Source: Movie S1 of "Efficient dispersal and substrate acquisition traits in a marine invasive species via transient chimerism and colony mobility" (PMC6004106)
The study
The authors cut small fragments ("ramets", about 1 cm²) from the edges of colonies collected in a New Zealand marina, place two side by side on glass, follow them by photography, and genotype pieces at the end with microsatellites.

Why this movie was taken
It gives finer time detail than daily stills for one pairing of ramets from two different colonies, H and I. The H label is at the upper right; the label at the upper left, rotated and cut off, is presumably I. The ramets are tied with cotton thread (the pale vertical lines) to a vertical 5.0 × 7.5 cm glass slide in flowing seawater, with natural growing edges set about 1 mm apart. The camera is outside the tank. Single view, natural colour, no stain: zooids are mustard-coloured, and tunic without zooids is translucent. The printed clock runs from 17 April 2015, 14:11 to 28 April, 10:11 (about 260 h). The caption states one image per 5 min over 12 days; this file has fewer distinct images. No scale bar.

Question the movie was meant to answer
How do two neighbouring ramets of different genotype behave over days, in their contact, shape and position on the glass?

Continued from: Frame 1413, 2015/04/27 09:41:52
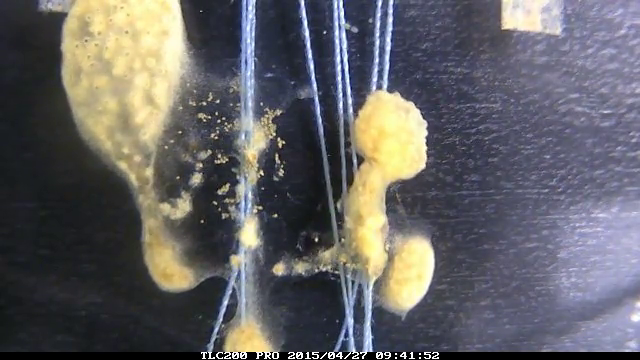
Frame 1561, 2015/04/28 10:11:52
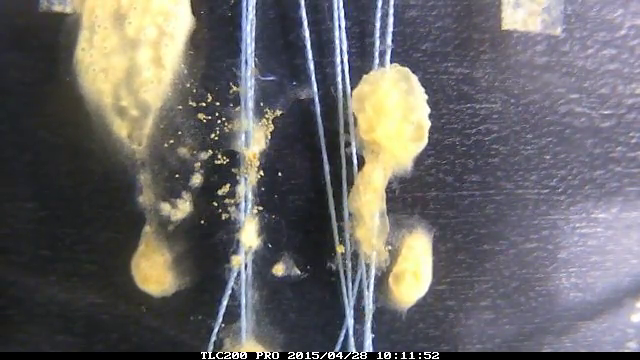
Both former partners continue to divide into smaller pieces, with zooids drawn toward opposite ends of each thinning neck. I's main body keeps climbing away, while its tail rounds into a drop. By 06:11 the neck between them is a greyish, grainy strand with few zooids. The clear film reaching toward the thread also retracts or breaks down overnight, and I's lowest lobe travels almost out of view. The stranded grains stay put, so the living pieces are moving rather than the slide. Tunic contraction and regripping probably drive this, while tunic left without zooids breaks down.

On H's side, the bridge remnant breaks up by 17:41, leaving one isolated clump. H's knob extends upward, but its stalk still joins it and turns translucent along one edge. The lower lobe now stands apart.

I's main body closes its siphons once more, at about 20:41–21:41 on the 27th, reopens by 22:41, and still shows some small siphons at the end, so it probably remains able to feed. The movie thus shows apparent fusion followed by retreat and fission. With no sharp rejection line, incompatibility remains possible but unproven, and only genotyping can show whether zooids crossed over.

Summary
Each ramet is a sheet of filter-feeding zooids in a shared living tunic. Siphons and cloacal spaces probably set its volume within minutes to hours, while tunic contraction, regripping and breakdown reshape it over days. After cutting (17 April), I and H reopened siphons, swelled and came into apparent contact by 22:41 on the 18th, while I already closed and reopened on its own. Their tunics joined broadly by 15:11 on the 19th, and the seam was nearly gone by 02:11 on the 20th. The joined colony then cycled between feeding and shutdown, often every 4 to 8 h, and its bridge survived repeated contractions. From early on the 22nd, I withdrew zooids from its side facing H, and some stranded there probably regressed. The vacated tunic tore from about 22:41 on the 24th and had mostly gone by 19:11 on the 25th. The bridge's middle cleared from about 11:41 on the 26th. Both partners kept constricting into pieces until 10:11 on the 28th, when I's main body had climbed away and still showed small siphons.

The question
Two neighbouring ramets of different genotype spread into contact, apparently fused, remained joined for about a week, then retreated, separated and fragmented. The movie answers clearly for contact, shape and position: separate at 17 April 14:11; joined at 20 April 18:41; I's inner side withdrawing at 22 April 12:11; I hollowed beside H at 23 April 18:11; apart and in pieces at 28 April 10:11. It only partly answers how genotype matters. In other *D. vexillum* pairings, colonies that rejected each other first formed a non-fusion front, and some then retreated (PMC6821838). No such sharp line appears here, and splits also cut through each partner's own tissue, but there is no self-paired or lone control and only one pair. Surface views cannot show cellular fusion or zooid exchange.

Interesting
1. I closed nearly all its siphons about twenty times, at all hours, and on 19–20 and 21–22 April at intervals of about 4 to 8 h. Most closures came with steady light and a still slide, and on 24 April closure preceded the light change. An internal cycle of pumping and rest, sometimes advanced by disturbance, fits better than a daily cue. The recurrence is sure, the cause is not. Test with constant light and undisturbed flow, then single light or vibration pulses.

2. Coordination between I and H changed. On 18 April, before joining, I closed while H stayed open. On 19–20 April they closed together, and at 16:41 on the 19th I and H's adjoining lobe were losing their siphons before H's outer lobe. By 22 April, at 15:11, I was shut while H's lobe still showed siphons. Joining may have opened a signalling path that later weakened, but a shared stimulus is not excluded. Confidence is moderate, since H's siphons become hard to see. Test by touching one partner, filming both at high speed, and tracing contractile cells across the junction.

3. Zooids left tunic that stayed anchored, and necks thinned as tissue gathered at both ends. Fission may combine zooid withdrawal, local regression and tunic breakdown. The pattern is clear, the mechanism uncertain. Test by tracking marked zooids and tunic, staining for cell death, and comparing self-paired and lone ramets.

